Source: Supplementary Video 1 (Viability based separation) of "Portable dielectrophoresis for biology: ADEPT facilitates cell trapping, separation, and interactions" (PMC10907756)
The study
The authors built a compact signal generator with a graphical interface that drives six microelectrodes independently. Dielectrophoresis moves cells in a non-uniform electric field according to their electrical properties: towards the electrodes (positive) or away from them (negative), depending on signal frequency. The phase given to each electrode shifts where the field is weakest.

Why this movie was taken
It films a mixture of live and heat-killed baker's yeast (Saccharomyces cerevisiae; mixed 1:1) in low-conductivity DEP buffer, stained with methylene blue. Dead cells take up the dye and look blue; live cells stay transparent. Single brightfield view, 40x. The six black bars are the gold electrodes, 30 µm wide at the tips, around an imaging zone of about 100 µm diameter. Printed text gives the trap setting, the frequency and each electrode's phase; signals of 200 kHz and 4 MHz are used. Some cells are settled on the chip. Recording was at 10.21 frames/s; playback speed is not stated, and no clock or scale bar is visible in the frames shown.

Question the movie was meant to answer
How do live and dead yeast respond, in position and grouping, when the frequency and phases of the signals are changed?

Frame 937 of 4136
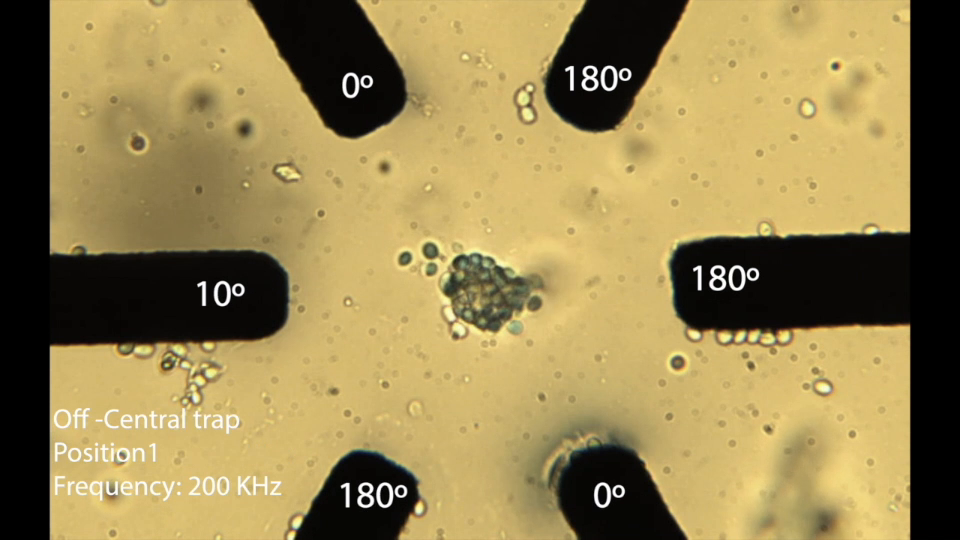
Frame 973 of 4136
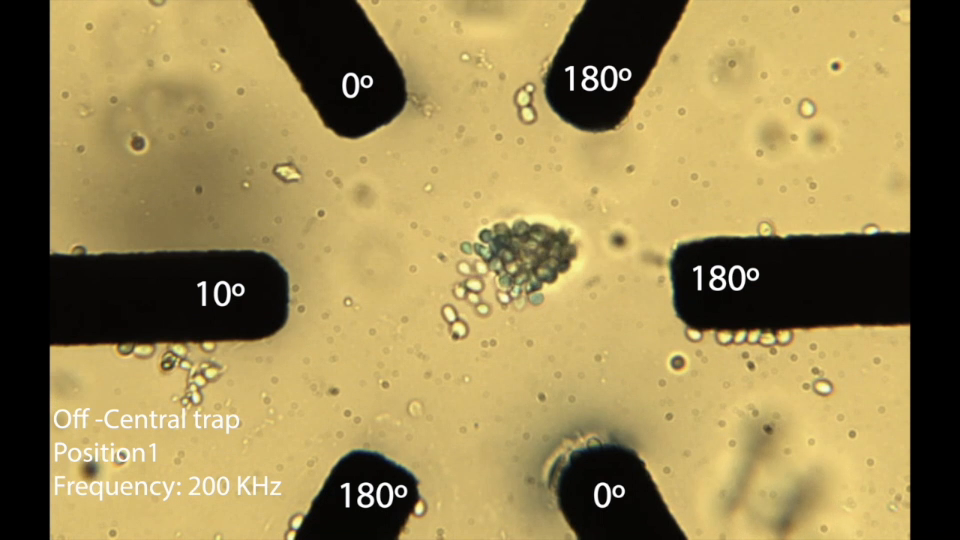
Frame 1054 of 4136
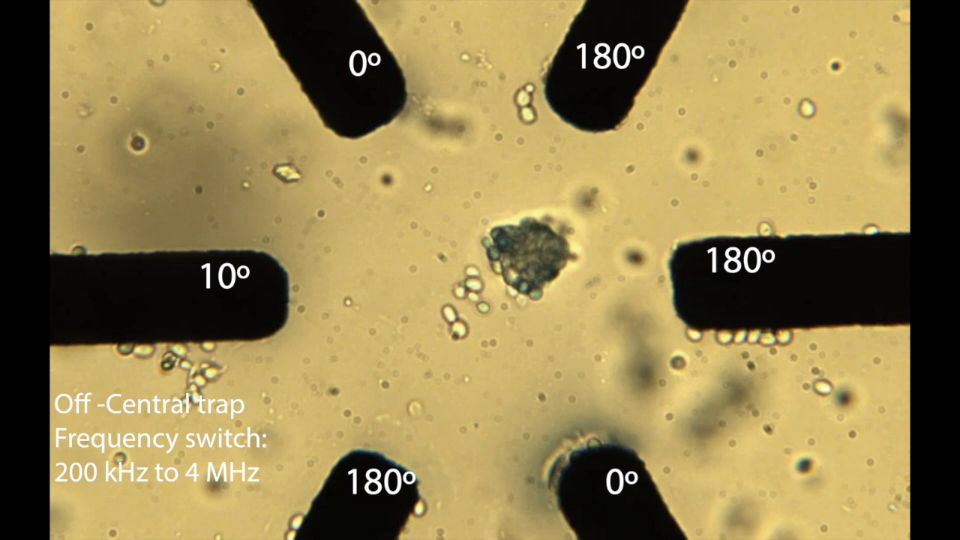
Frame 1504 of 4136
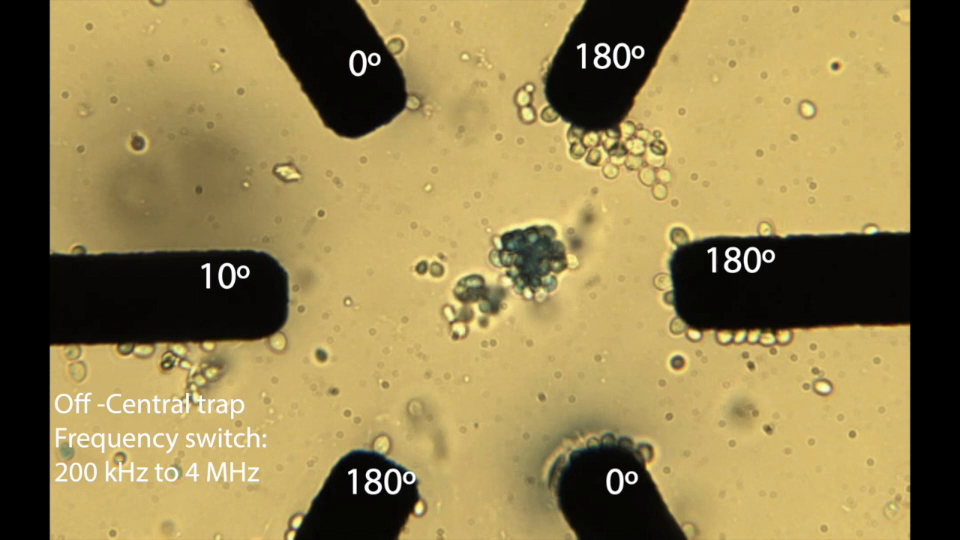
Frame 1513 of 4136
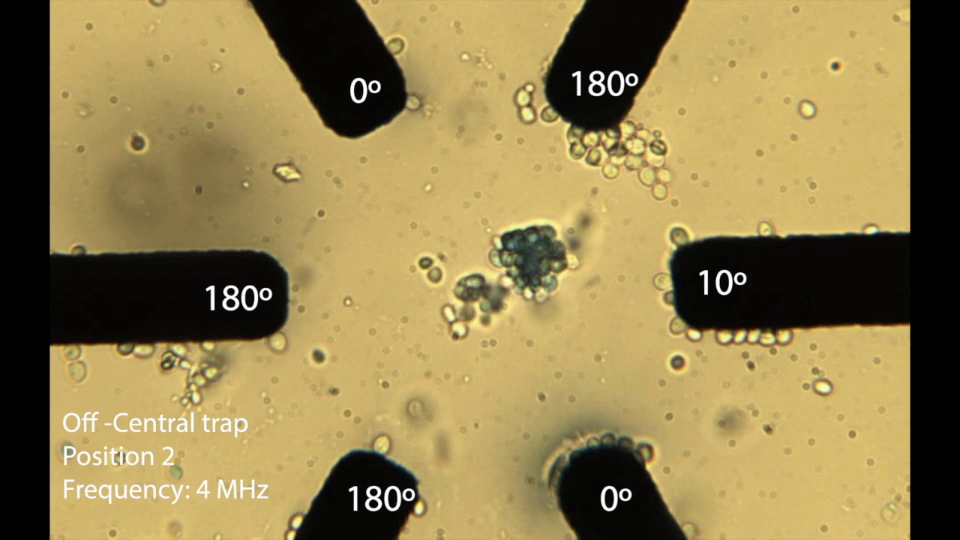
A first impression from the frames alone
The sideways trap shift is not predicted by the printed phases. Seen: with 10° on the left electrode, the heap settles up and to the right of centre. With 10° on the right, it settles down and to the left, and it does so at both frequencies. Inference from symmetry: in each printed setting, every electrode's left-right mirror partner is at nearly the opposite phase (0°/180° above and below, 10°/180° across). Equal amplitudes and a symmetric ring should then give almost the same field strength on both sides of the vertical midline. A low-order planar estimate puts the null on that midline, below centre in position 1 and above it in position 2. A second gap between nearly in-phase electrodes (0°/10°) also exists on the mirror side, yet no heap forms there. The notes' rule that cells go to the 180°/180° gap describes the result but does not explain it. Unequal amplitudes, coupling to a ground, delivered phases that differ from the labels, or a label error could set the real trap. The 10° offset, electrode irregularity or three-dimensional effects could also contribute. Any model inferring cell properties from the printed phases would be affected.

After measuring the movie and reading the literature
Printed electrode phases do not predict trap position
The yeast heap sits at the distance from centre that the electric field predicts, but about 120 degrees round the ring from where the phases printed on the electrodes would put it, probably because the phases were drawn on the wrong electrodes.

The delivered voltages, which would decide the cause, are not available. What follows separates what is seen from what is inferred.

Yeast here are pushed toward the weakest field, and the six electrode phases should decide where that is. The first reader noticed that the printed phases are nearly mirror-antisymmetric, so the weak spot should lie on the vertical midline, yet the heap goes sideways. That is correct.

Seen: the heap sits at the centre in the central setting, at 0.31 ring radii toward +35 degrees in position 1, and at 0.33 radii toward -151 degrees in position 2, alike at both frequencies. A three-dimensional field calculated for the imaged electrodes gives one trap at 0.33-0.41 radii, but straight down and straight up instead. The radius is right in 2 of 2 settings, the direction wrong in 2 of 2. Including the companion yeast movie and the granulocyte movie, direction is wrong in 5 of 5 off-centre settings from 3 movies, though the two yeast movies share one chip.

Most physical causes tested fail. Height, floating potential, noise and single-channel errors do not give the seen position, and none of 4335 two-channel error combinations fits all three settings.

Inferred: the phases are drawn on the wrong electrodes, about 70%. Moving them two electrodes round the ring reproduces both positions within 0.05 radii and keeps the central trap; a mirror-order numbering does equally well, so the true assignment is unknown. The labels also contradict each other: against the text's sequences, the main movie's off-centre labels run counter-clockwise, its central labels and the companion's labels clockwise, although the chip is rotated, not mirrored.

Against it: live cells, which seek strong field at 4 MHz, separate the two label sets clearly in only 1 of 3 clusters (main movie position 1: 23rd against 70th percentile). Position 2 and the companion movie barely discriminate, and one broad companion measure slightly favours the printed labels. The 120-degree shift fits one chip only: the granulocyte is about 164 degrees off and further out, and supplementary Figure S1 fits no pure renumbering. The two positions are half-turn copies of one drive, and the shift was chosen after seeing the data.

The nearest opened paper, on four-electrode chambers, computes how drive pattern sets trapping but checks no labels. The 2023 hardware paper was not readable. The live-dead separation itself is not in doubt; calculations that rely on a particular electrode's printed phase are.

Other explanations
A. Channel errors: one electrode (amplitude 0-2x or phase in 15 deg steps) misses by at least 0.31 R in position 1 and 0.33 R in position 2. Two electrodes with fixed errors, 4335 combinations: 0 fit; best miss 0.24 R, and that one loses the central trap. Three or more wrong channels untested. About 8%.
B. Irregular electrodes, small errors, the 10 deg offset: imaged shapes and 10 deg move the direction about 1 deg; 15%/15 deg noise in 300 draws gives -113 to -65 deg, never +35. About 2%.
C. Height or ground return: no change from 3 to 28 um or with floating charge. Lid and off-frame leads not modelled. About 6%.
D. Correct labels with electrically driven flow or travelling-wave force: must act alike at 200 kHz and 4 MHz and match the field radius by chance. Untested. About 8%.
E. Rule 'cells go to the 180/180 gap': true for main-movie labels, false in MOESM2, where the same physical trap lies in the 0/10 gap. Rejected.
F. Drift or tracking artefact: rejected.
Other or unknown: about 6%.

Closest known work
PMC10907756 (opened): same data; phase-steered traps, no check of labels against a field. PMC10673075 (opened, passages): computed fields, forces and trajectories for four pointed electrodes in object-shift, one-versus-three and field-cage drive; same principle that drive pattern and its symmetry fix where weakly polarisable objects go; four electrodes, no phases of 10 deg, no experiment, no label check. PMC6189918 (search abstract only, not opened): field model for closed-loop sorting. The source's ref. 33 (2023) on phase positioning was not found in open papers and NOT read; it may contain the field model. Left as new: only that these printed phases and this trap do not match, which concerns annotation rather than biology.

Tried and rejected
One- and two-channel errors, noise, height, floating potential, second minimum. Labels turned by 180 deg: still 0.31-0.35 R off. Mirrored camera view between movies: rejected. Live-cell test: inconclusive over the whole annulus and in MOESM2 (a first try ran out of memory); clear only for position 1 of the main movie. Searches found no report of this mismatch.

